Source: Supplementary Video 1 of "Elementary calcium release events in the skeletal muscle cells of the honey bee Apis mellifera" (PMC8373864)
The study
The authors enzymatically isolate intact skeletal muscle fibres from the hind-leg tibias of young adult honey bees (Apis mellifera), load them with a calcium dye, and use confocal microscopy to study calcium inside the cells at subcellular scale.

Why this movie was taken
It belongs to the two-dimensional (XYT) recordings of fibres at room temperature in normal Tyrode's solution (2 mM calcium), with no stimulation described. Green is Fluo-8, loaded as Fluo-8-AM, which is brighter when calcium is higher. Two panels appear to show the same fibre: the left carries a running number (1 to 9 in the usable frames), and the right is labelled "Stack", probably an accumulation of the images so far, though the paper does not explain it. XYT series were captured at 1 image per second; the number is probably the image number, but this is not stated. Original pixel size was 0.328 µm; the movie has no scale bar.

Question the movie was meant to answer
In an unstimulated fibre, does the calcium signal change over time, and if so where and how?

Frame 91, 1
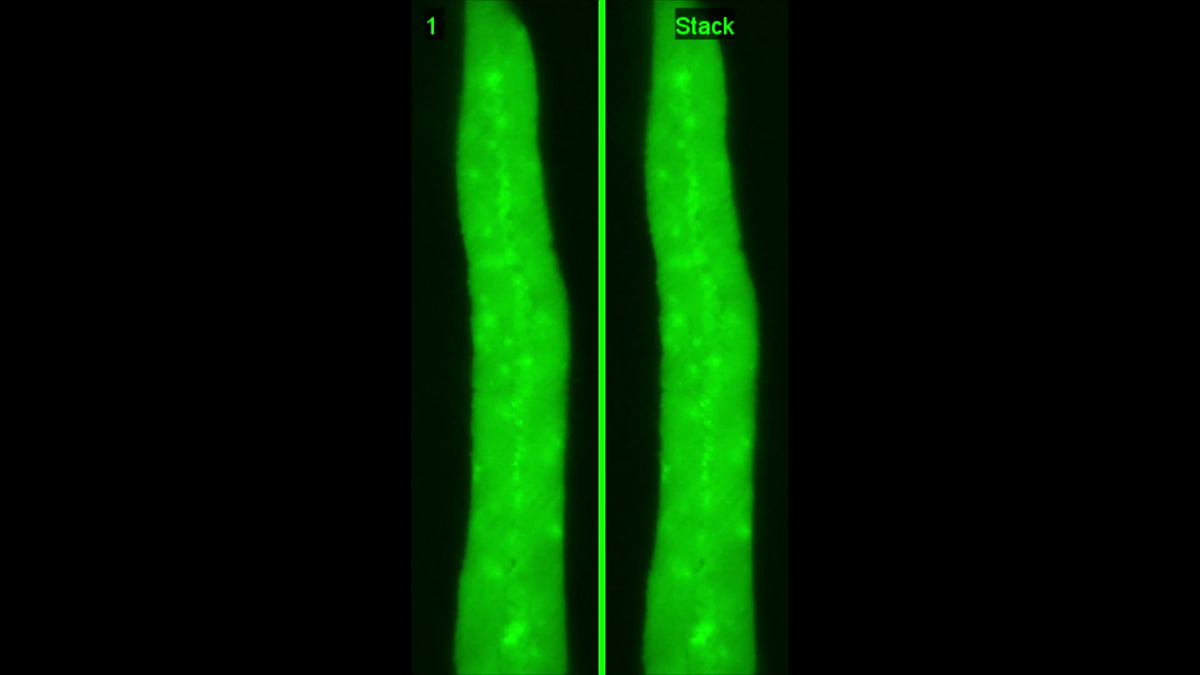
This is a single muscle fibre from a honey bee leg, a cell that turns a membrane signal into contraction through calcium. In insect skeletal muscle generally, depolarisation opens voltage-gated calcium channels in the surface membrane and its transverse tubules. The entering calcium triggers ryanodine receptors to release more from the sarcoplasmic reticulum, calcium binds troponin so that the myofibrils shorten, and SERCA pumps then refill the store. With no stimulation described, the movie asks whether this machinery stays silent or lets calcium escape spontaneously, and whether that happens locally or along the whole fibre.

The fibre appears intact and at rest: it holds its Fluo-8 within a sharp boundary, which fits a sealed membrane and working esterases that trapped the dye, and it shows no contracted clump or sharply bounded band of high calcium. Fluo-8 is fairly even through the cytoplasm, with brighter spots strung along the fibre's axis and others scattered toward its edges. The axial row probably marks the core, where many tubular insect leg muscles keep their nuclei and associated organelles. One image cannot tell locally raised calcium from dye concentrated in compartments; spots that persist unchanged would favour the latter. The "Stack" panel matches the single image, as expected if accumulation starts here.

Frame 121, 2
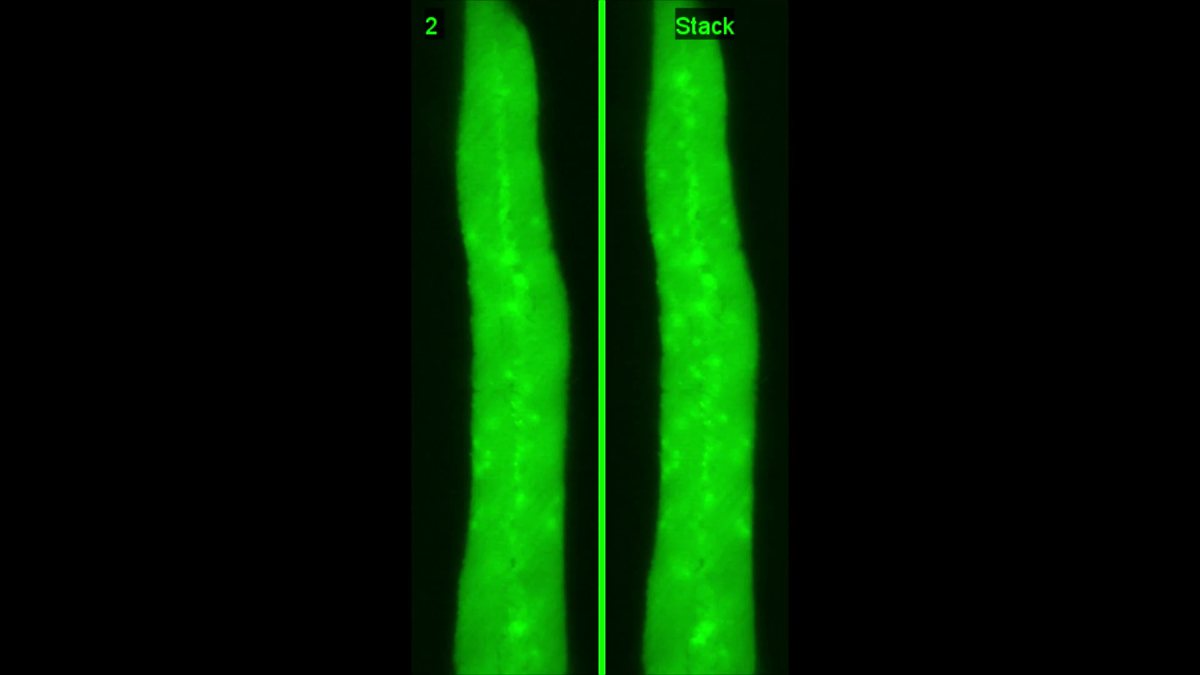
The resting fibre is releasing calcium spontaneously, in small separate places. Between the two images many Fluo-8 spots outside the core vanish, including a group beside the core at mid-length. Others appear elsewhere, such as a cluster by one edge toward the broader end, which includes a site already bright at clock 1. The core changes too: a large patch lights up on it at mid-length where clock 1 showed only background, and a bright spot near the broad end clears. The fine axial beads stay put, so they are probably dye held in organelles, while many other spots were brief calcium rises. A focus shift is unlikely, because the beads and outline keep their positions.

These events resemble calcium sparks: probably a few ryanodine receptors open together on the sarcoplasmic reticulum, then close while diffusion, buffers and SERCA clear the calcium. Sparks normally last 10 to 100 ms (PMC4701461), so images about a second apart would catch different ones. Here the release neither spreads along the fibre nor visibly shortens it. The stack keeps old and new spots together, supporting accumulation and showing that many sites can fire.

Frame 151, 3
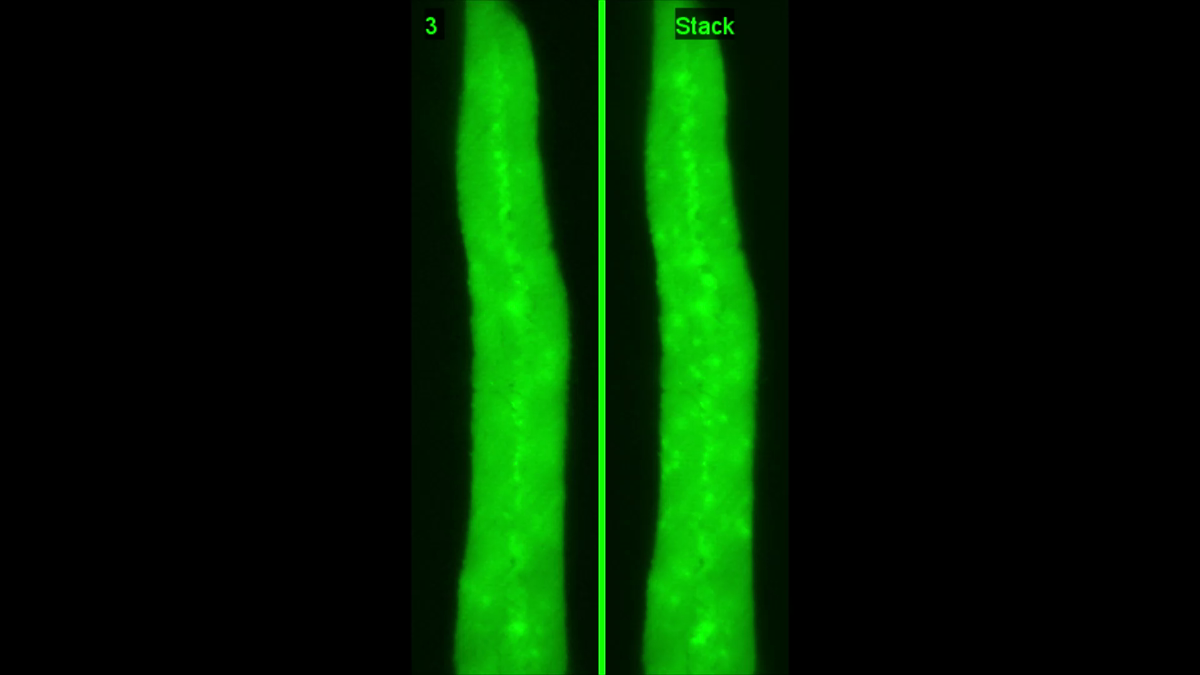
The fibre clears most of its earlier local calcium rises and starts a few new ones, so release looks scattered and asynchronous. The cluster at the fibre's edge and several spots beside the core return to background, while a diffuse patch appears near the opposite edge around mid-length and a small spot appears off the core toward the broader end. The diffuse patch could be release just outside the focal plane, or calcium already spreading from its source.

The core behaves in three ways: its fine beads persist, consistent with dye held in organelles; two patches that were bright on it at clock 2 fade while spots toward the narrow end brighten; and the large mid-length patch that lit up at clock 2 stays bright. That patch was absent at clock 1, so dye sitting unchanged in an organelle cannot explain it; release there is probably prolonged or repeated, although a dye-rich organelle that took up calcium could look alike.

Fewer compact sites are bright now, which at one sample per image may be chance. Overall Fluo-8 and fibre shape hold steady, so the release sites are not recruiting a fibre-wide wave. The stack keeps faded spots undimmed, suggesting it stores maximum brightness.

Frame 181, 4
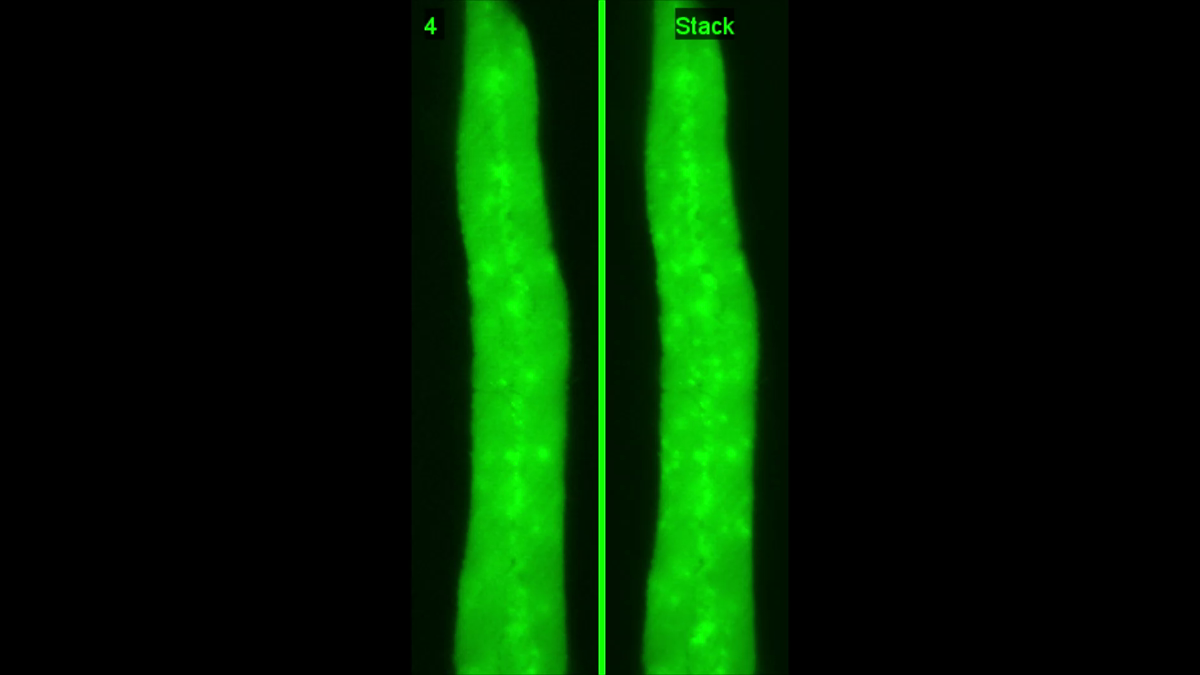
The fibre has another round of local calcium release, busier than the last, so the lull at clock 3 was probably chance sampling rather than a store running down. Fluo-8 brightens at new places along much of the fibre: a compact pair at one level between mid-length and the broader end, one on the core and one well off it, others flanking the core nearer the middle, and one close to the surface at the shoulder. The diffuse patch near the edge has meanwhile faded, as expected if its calcium was diffusing away and being pumped back.

The off-core member of the pair shows that release does not need the core; sharing a level may be coincidence. The core also gains bright patches toward the narrow end and a lengthwise glow just beyond the pair, while its large mid-length patch has now stayed bright since clock 2. Having been absent at clock 1, it fits prolonged release or repeated firing better than dye simply trapped there. Between sites Fluo-8 stays steady and the fibre keeps its shape, so even this denser activity triggers neither a wave nor visible shortening.

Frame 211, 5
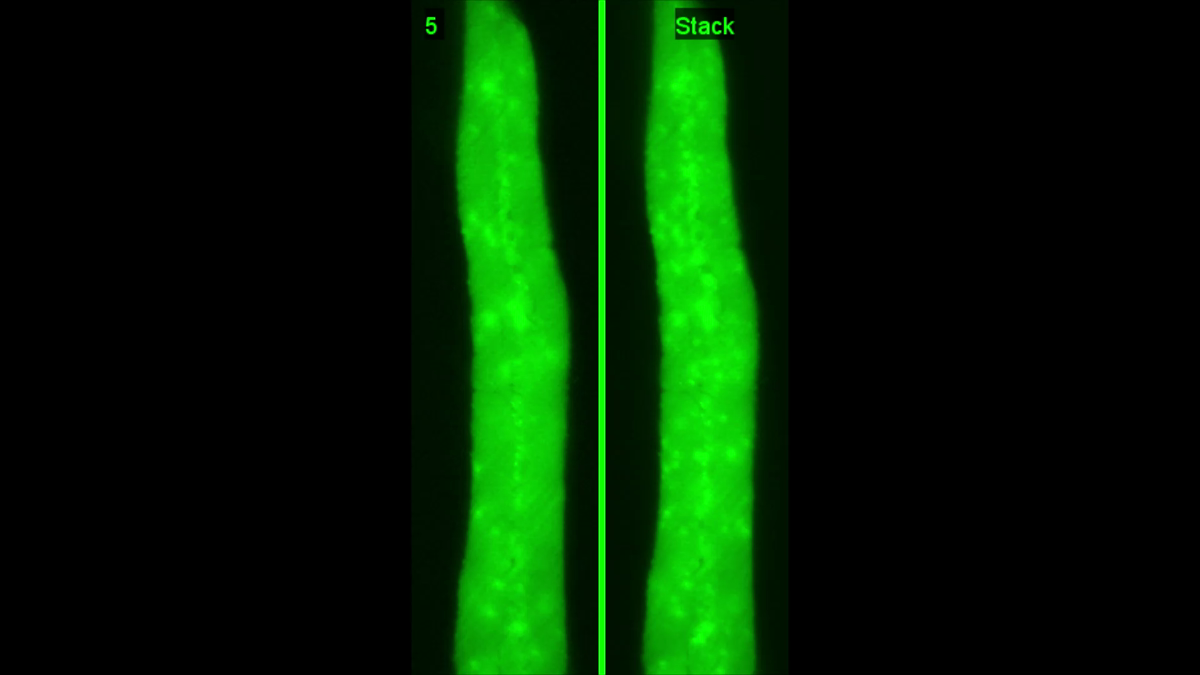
The fibre is at its busiest so far, releasing calcium at many places from the narrow to the broad end, and some release returns to places already used. Large new patches light up close to the narrow end, between core and surface farther along, and near the broad end, while a diffuse rise spreads under the surface around mid-length. A spot at the fibre's edge toward the broader end and a patch beside the mid-length core were not bright at clock 4, yet both closely match marks already in the stack. This suggests that some groups of ryanodine receptors close, recover and fire again, although neighbouring groups could look the same at this resolution.

Both members of the clock 4 pair have cleared. Where the core member was, only fine beads remain, which separates the persistent axial structure from the brief calcium rise over it. The large mid-length core patch remains but has lengthened toward the broader end, which again points to ongoing or repeated release there.

Fluo-8 between sites and the fibre's shape stay steady. Even at this density, release is too local or too brief to recruit a visible wave or shortening.

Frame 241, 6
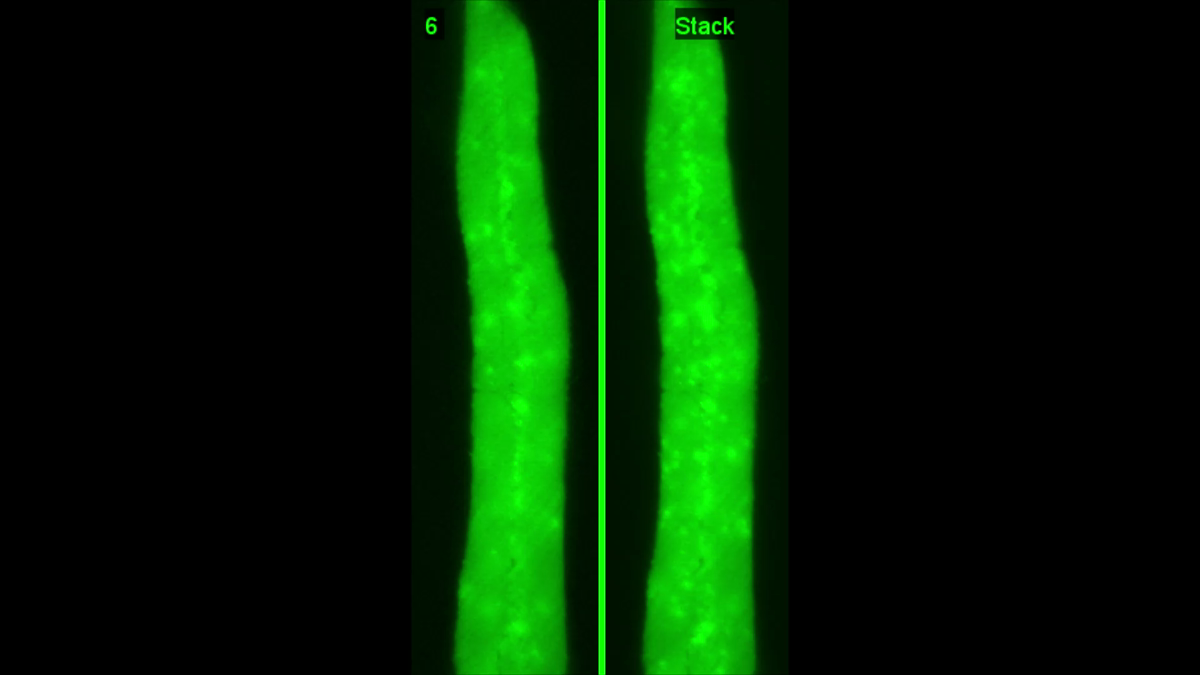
The fibre turns over its local calcium releases again, with fewer bright sites than in the crowded image before and several of them at or beside the core. Just below mid-length, where the axial row held only fine beads, Fluo-8 brightens into a compact oval. A patch beside the core a little above it also brightens, at a place that was bright at clock 1 and has been dim since, so this is a probable repeat. The beads are therefore probably persistent dye-rich structures with release sites close by, although calcium entering an organelle that holds dye could look similar.

The large mid-length core patch loses the extension it gained at clock 5, so that extension was probably a transient calcium rise rather than trapped dye. A patch between the core and the surface stays bright in both images, suggesting prolonged or repeated release.

The two edge spots toward the broader end have cleared, while one near the opposite surface lights up on or beside a mark already in the stack, again hinting at reuse. Neighbouring cytoplasm and fibre shape stay steady, so there is still no wave or visible shortening.

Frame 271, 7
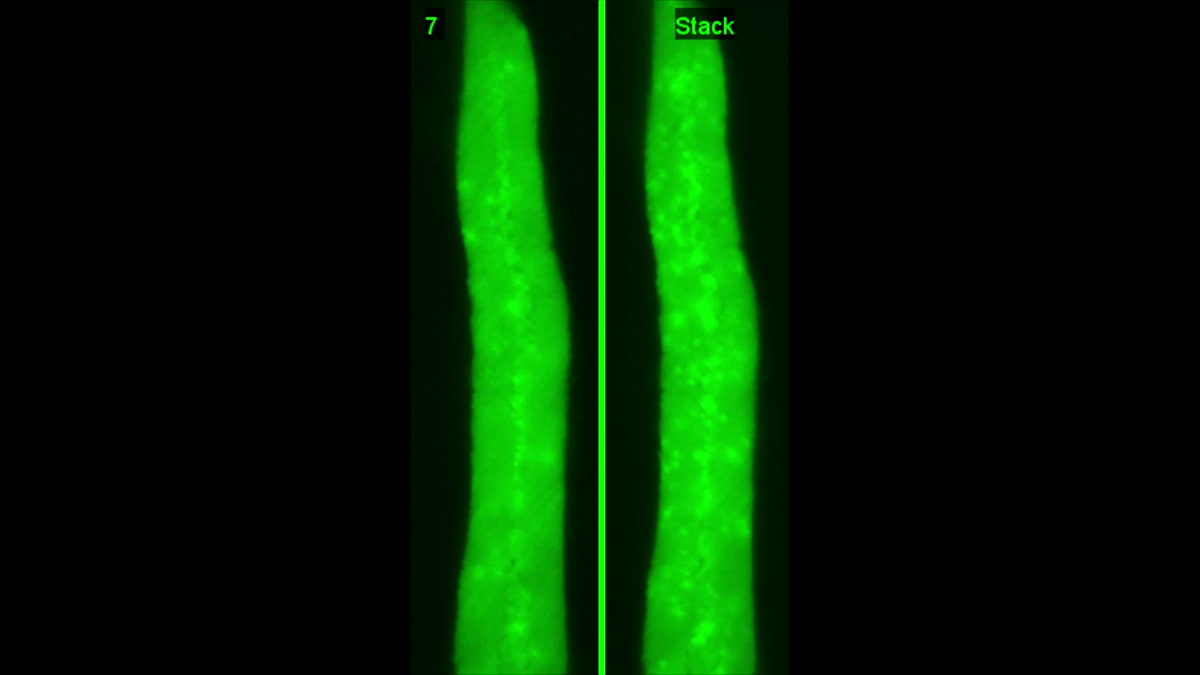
The fibre clears most of its clock 6 releases and fires fewer and mostly fainter ones, so its sampled activity dips again without stopping. The compact oval on the core just below mid-length shrinks back to fine beads, and the patch beside the core above it fades. This supports brief calcium rises next to persistent, dye-rich structures. The patch between the core and the surface, bright in the last two images, also clears, so even that longer or repeated release ended.

Toward the broader end, Fluo-8 brightens in a faint band reaching from near the core toward the surface, over the place where the off-core member of the clock 4 pair fired. Ryanodine receptors there have probably reopened, with calcium spreading across the fibre or several neighbouring sites firing together; one image cannot separate these. Along the opposite surface, nearer the narrow end, one spot is new, while another is a site also bright at clocks 2 and 6, so it is either still releasing or firing again. The mid-length core patch persists, slightly smaller, and there is still no wave or visible shortening.

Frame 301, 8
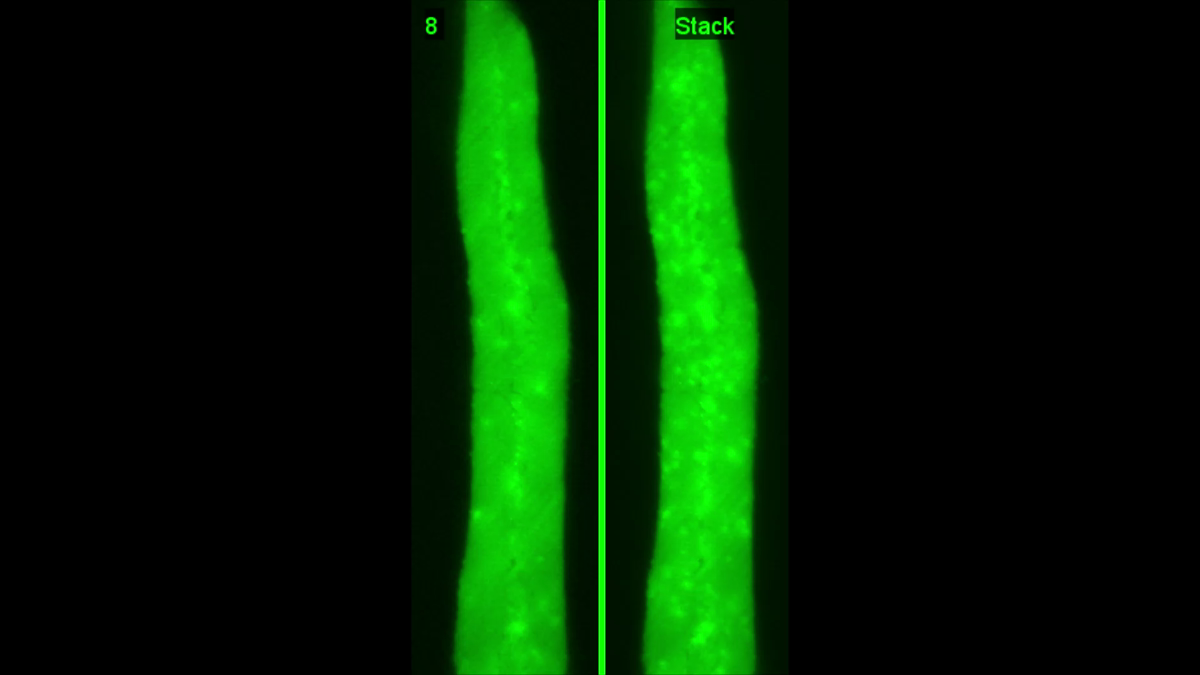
The fibre clears the crosswise band from clock 7 and releases calcium at other places. Fluo-8 in the band returns to background, with no bright front above or below it. Even that broader release therefore seems to have died out locally, probably because buffers and SERCA removed calcium before enough neighbouring ryanodine receptors opened, though a brief spread between images could be missed.

A bright patch now appears between the core and the surface just below mid-length, where the earlier stack had no clear mark, so the fibre is still recruiting new sites. Lower down, an edge spot lights up on an existing stack mark, another sign of repeated firing. At a level between them, a diffuse glow forms around the axial beads, which stay distinct within it, fitting cytosolic release beside dye-rich structures.

The mid-length core patch persists, and the fibre shows neither a wave nor visible shortening.

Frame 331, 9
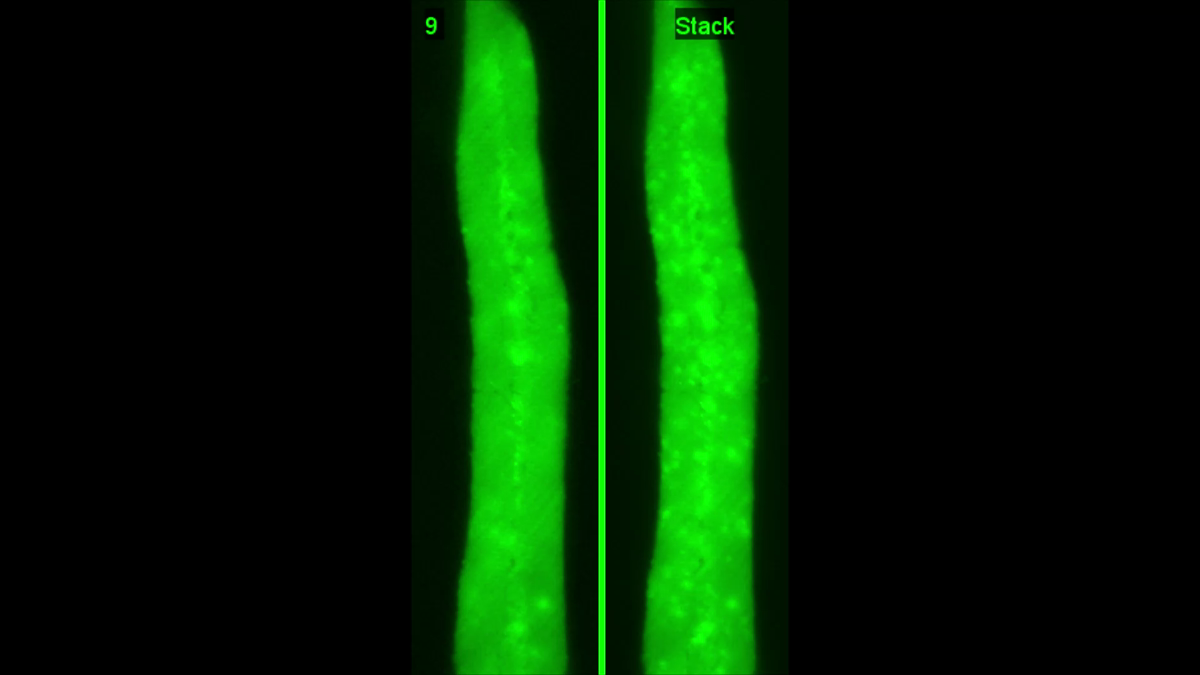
The fibre fires a new, broad release on its core while the clock 8 releases die away. Just below the persistent mid-length core patch, Fluo-8 brightens into a round patch about a fifth of the fibre's width. Its centre was dark in every earlier image, but its margin reaches the place beside the core that fired at clocks 1 and 6, so a known site may have taken part. The older patch is still present, somewhat smaller, so this is a second site rather than one that moved. Its breadth suggests many ryanodine receptors opening together, or calcium already spreading from a smaller source.

The patch between core and surface and the lower edge spot have cleared. The glow around the axial beads is also gone while the beads remain, strengthening the distinction between brief cytosolic calcium and lasting dye-rich structures. Toward the broader end a compact off-core spot appears at a new place, and a diffuse patch appears over a site that was active at clock 5.

Across these nine images, the unstimulated fibre's calcium changes repeatedly, but locally and asynchronously. Removal apparently keeps pace with release: Fluo-8 between sites shows no sustained rise, and neither a wave nor visible shortening appears.

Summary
This honey bee leg fibre, even unstimulated, seems to let calcium escape from its sarcoplasmic reticulum in small bursts. Ryanodine receptors probably open in local groups, while diffusion, buffers and SERCA clear the calcium. At clock 1 the fibre holds Fluo-8 in an axial row and scattered spots. By clock 2 many off-core spots have vanished, others have appeared, and a large patch has lit up on the mid-length core. Compact rises thin out at clock 3, climb at clock 4, are most numerous at clock 5 and fall back from clock 6, roughly 8 to 22 per image, a spread no larger than chance sampling would give. Release returns near earlier sites from clock 5, forms a faint crosswise band at clock 7 that is gone by clock 8, and makes a broad core patch at clock 9. Fine axial beads persist throughout, probably as dye-rich structures. Sites are active near the surface, in the interior and at the core, yet Fluo-8 between them changes by less than 2%, and no fibre-wide wave or visible shortening follows.

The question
Yes: the unstimulated fibre's calcium signal changes, locally and asynchronously, along its length and from core to surface. Comparing clocks 1 and 2 shows this first; clocks 4 to 5, 7 to 8 and 8 to 9 show sites clearing while others light up. The steady outline and axial beads argue against movement or refocusing, and the steady background argues against bleaching. The movie clearly answers whether and where in this one fibre and plane, but only partly how. At probably one image per second, it cannot resolve rise, decay or spread, or exclude brief waves. Ryanodine receptor release is inferred, since no blocker was used, though such fibres do release stored calcium when these receptors are activated (PMC6377601). Light-induced release is not excluded.

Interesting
First, some sites seem to fire repeatedly. An edge spot toward the broader end is bright at clocks 1, 2 and 5 but dim at 3 and 4, and a site beside the core is bright at clocks 1 and 6 but dimmer between. Rises in non-consecutive images coincide about twice as often as expected if sites were scattered at random along the fibre (24 pairs against about 11), and the excess remains without the core. Some receptor clusters may be unusually excitable. I am fairly sure of the repeats, less of the cause; longer, faster recordings with ryanodine could test it.

Second, the mid-length core patch is absent at clock 1, appears by clock 2 and stays bright to clock 9 while changing size. Dye trapped there from the start cannot explain that. It could be prolonged or repeated release, or calcium taken up by a dye-loaded organelle such as a mitochondrion; it sits near the display's upper limit, so changes in its brightness are hidden. Long-lasting sparks of up to seconds are known from other cells (PMC4701461). My confidence is moderate that it is active; nuclear and mitochondrial stains, then store depletion, would separate the sources.

Third, the clock 7 band runs across the fibre rather than along it. Transverse tubules or aligned reticulum might favour crosswise recruitment, but most rises are about as long as they are wide, so the band is an exception. With one clear example, my confidence is low; fast line scans in both directions with a membrane dye would test it.

